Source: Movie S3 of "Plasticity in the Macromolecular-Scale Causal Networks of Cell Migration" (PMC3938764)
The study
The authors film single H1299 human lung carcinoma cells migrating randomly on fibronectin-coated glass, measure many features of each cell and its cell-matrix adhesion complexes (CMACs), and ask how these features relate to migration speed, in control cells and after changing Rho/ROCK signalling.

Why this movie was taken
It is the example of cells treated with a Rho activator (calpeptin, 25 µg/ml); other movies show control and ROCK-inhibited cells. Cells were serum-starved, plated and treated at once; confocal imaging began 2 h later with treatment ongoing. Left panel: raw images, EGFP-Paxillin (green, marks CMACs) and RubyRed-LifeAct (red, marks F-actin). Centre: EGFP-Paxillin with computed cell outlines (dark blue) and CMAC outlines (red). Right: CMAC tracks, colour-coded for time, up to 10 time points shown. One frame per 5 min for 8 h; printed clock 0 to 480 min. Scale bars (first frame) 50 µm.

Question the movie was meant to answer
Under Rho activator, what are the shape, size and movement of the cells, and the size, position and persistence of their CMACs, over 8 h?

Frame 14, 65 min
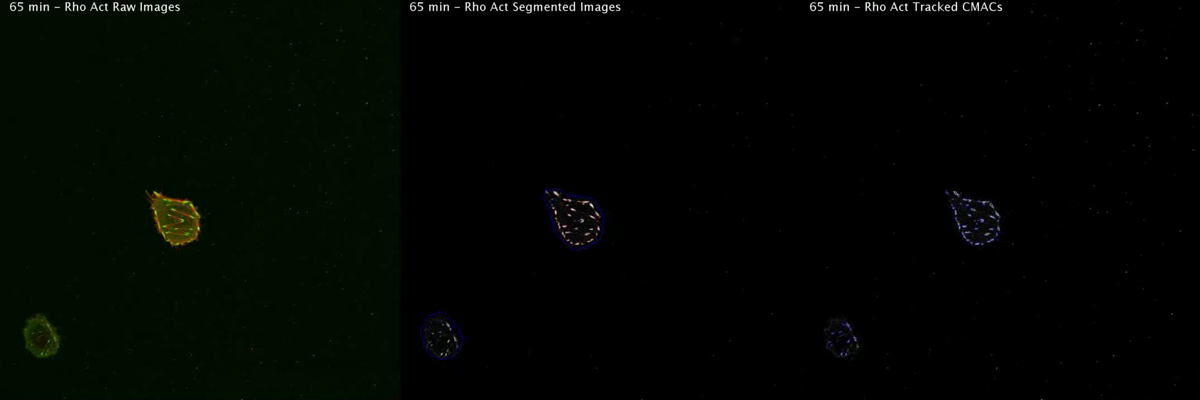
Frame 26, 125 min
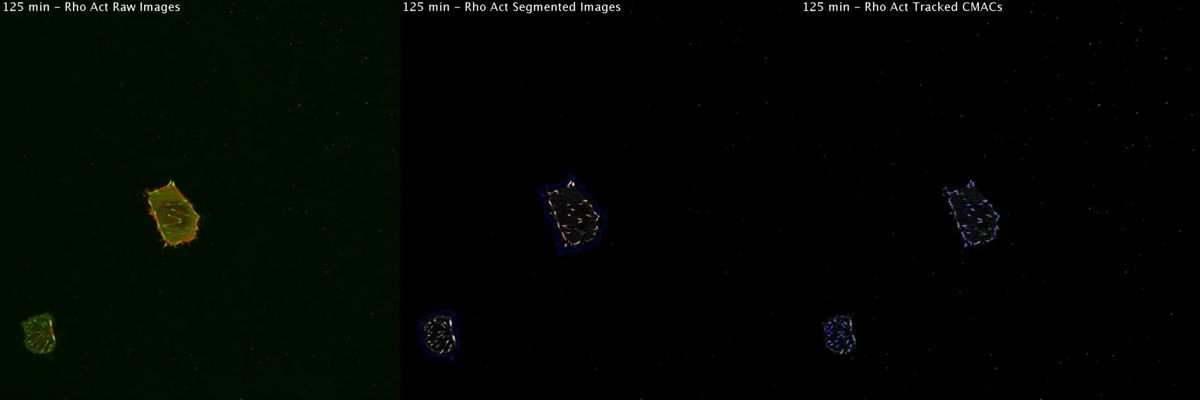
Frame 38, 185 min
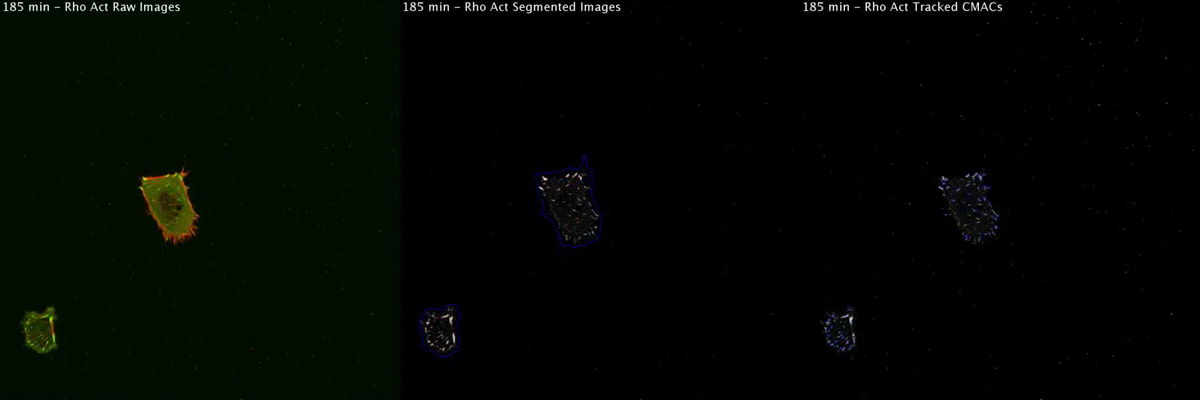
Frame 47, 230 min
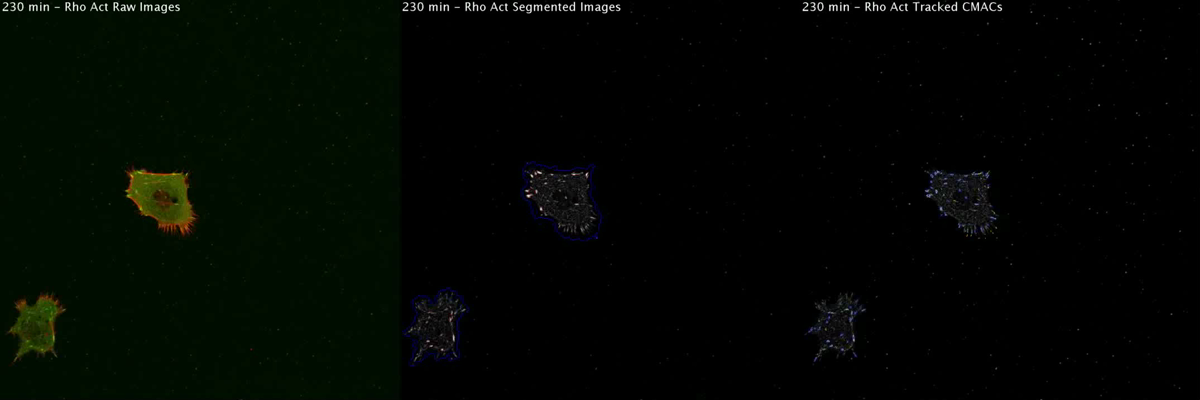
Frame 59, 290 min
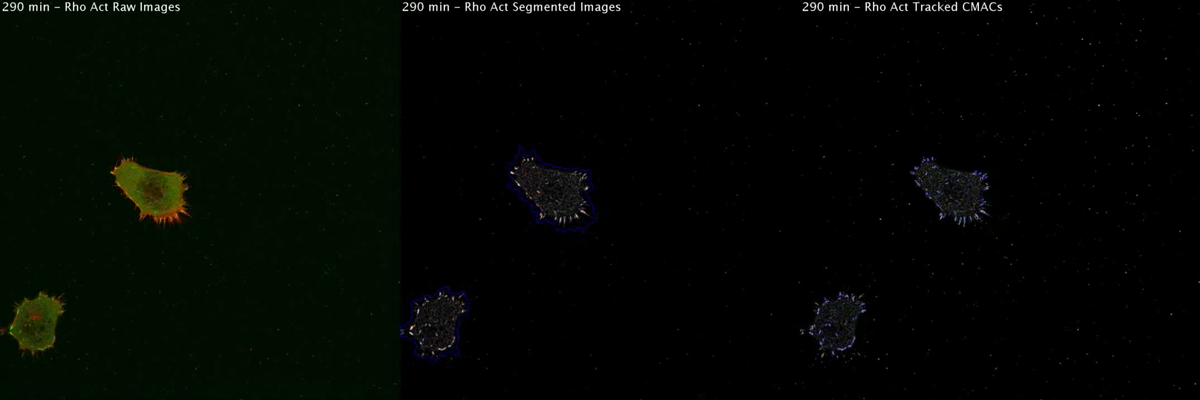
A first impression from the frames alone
Each cell dismantles its interior adhesions at its own time, over an hour apart, under the same drug bath. Seen: the bright cell loses its sharp interior CMACs and V-shaped pair at about 145-185 min. Over the same frames the neighbour keeps very sharp interior CMACs and a thick side bundle. The neighbour then loses most of its strong CMACs between about 215 and 245 min as it bursts outward. The neighbour's crisp adhesions at 150-190 min argue against field-wide focus drift as the cause of the bright cell's loss, although local lifting or thickening remains possible. A uniform decay of calpeptin should act on both cells together. Inference: the switch from contractile with interior CMACs to spread with rim CMACs may follow a cell-intrinsic clock or a threshold set by attachment history, since the neighbour also assembled its CMACs later (from about 35 min). The background treats Rho activation as one continuous state, so a delayed, unsynchronised exit from it is unexpected.

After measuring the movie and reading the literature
Two drugged cells reorganise adhesions at different times
Two lung cancer cells in the same Rho-activating drug bath each lost the strong adhesions under their middle at about the time they spread out, one roughly an hour and a half after the other, probably because it was later in settling and spreading.

The cause is untested: no Rho activity, drug level or z-stack was recorded, and there are two treated cells in one movie. What is seen is a difference in timing.

At time zero the upper cell is compact and contractile, with fibres crossing its base between bright interior adhesions. The lower cell is a plain disc with none. Over two hours the lower cell builds the same architecture while the upper one begins to dismantle its own.

The first reader's observation holds in 2 of 2 cells, with a correction. The upper cell's strong interior adhesions decline from about 95 min, are half gone at 120-140 min and mostly gone by 190 min; the quoted 145-185 min is the second half. At 175 min the neighbour still reads 92 against 35. It then falls from 75 to 17 between 210 and 245 min. The half-loss gap is 45-105 min in 24 of 24 settings for strong adhesions. It vanishes in 8 of 8 settings that also count weak spots and texture, and completion times differ by only about 40 min.

Drift and bleaching do not explain it, and specks on the glass near each cell stay bright while its adhesions fade. Local lifting of the cell centre cannot be excluded.

Interior loss comes before the matching area gain in 17 of 18 comparisons, with one reversed; area rises 1.8-fold and 3.6-fold. The simplest account is ordinary spreading, slowed and unsynchronised, with the neighbour starting later. Cells are known to spread asynchronously. The one DMSO cell also loses interior adhesions while keeping most of its rim signal, so interior loss is not specific to Rho activation. This also counts against spreading as the sole cause, because that cell was already spread and its area hardly changed. The ROCK-inhibited cell never has strong interior adhesions.

A cell-intrinsic clock cannot be tested, since the upper cell assembled its adhesions before filming. Nor does asynchrony exclude a waning drug, because cells may differ in threshold. That part of the reader's reasoning is too strong.

In the text, legends and figures I could open, the paper does not report this change; Fig S4, which covers the condition, was unavailable beyond its legend. The legend presents the movie as larger, stabler adhesions and reduced area, and Methods report no significant trends. These two cells do trend, so pooled Rho-activated data may mix compact and spread states; whether that affects Fig 6C is unknown. I found no paper with this exact stagger under calpeptin, but it is a case of a known kind.

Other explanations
1. Calpeptin effect wanes (degradation or adaptation) and each cell crosses its own threshold: about 20%. For: both cells go from contractile to spread; loss leads spreading. Against: interior loss also in the one DMSO cell. Untested: no drug or Rho readout. Asynchrony does not exclude a common decay with different thresholds, so the reader's argument is too strong there.
2. Cell-intrinsic clock from attachment or assembly: about 5%. B takes about 140-165 min from half-assembly to half-loss; A assembled before filming, so there is 1 interval from 2 cells. Untestable here.
3. Focus or local lifting: about 5%. Specks stay sharp near both cells during loss and rim CMACs stay visible; local lifting of the cell centre is untested without z-stacks. B's empty interior at 0-25 min may partly be a contact-plane effect.
4. Bleaching, drift or display scaling: under 2%.
5. Compression: weak signals are softened, which may contribute to the vanishing gap at the lowest threshold (inference); it cannot erase fibres in A while leaving them in B.

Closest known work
Nearest: PMC6310885 (opened in passages): spreading of fibroblasts and cancer cells is asynchronous in a population and is aligned by virtual synchronisation. Same: each cell spreads on its own schedule. Differs, and all that is left as new: strong interior CMAC loss timed in two H1299 cells under calpeptin, hours later than normal spreading.
PMC4749554 (opened in passages): same H1299 P/L cells, spontaneous and adaptive switching between migration modes. Same: single-cell state switching under one condition. Differs: migrating cells; no calpeptin in the passages returned.
PMC5694213 (opened in passages): central stress fibres and focal adhesions depend on Rho-kinase and FAK. Differs: fibroblasts, no staggered loss.
PMC5291721 (opened in passages): model of why adhesions sit at the rim; says peripheral placement is usual.
PMC2581916 (not opened, abstract opening only): reproducible phases of fibroblast spreading.

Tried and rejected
Drift, focus (debris specks), bleaching and codec keyframes as the cause. Sweep of 32 settings: stagger in 24 of 24 with strong-CMAC readouts, absent in 8 of 8 at the lowest threshold. Order test: 17 of 18 comparisons with loss first. Focus as the cause of the DMSO loss: rim signal largely kept. A check returned no output and is not used. Second cells in the DMSO movie were too dim and left the field. Fig S4 could not be opened. Searches for calpeptin-delayed spreading or staggered interior loss found no direct match, limited to titles and abstracts of open papers.

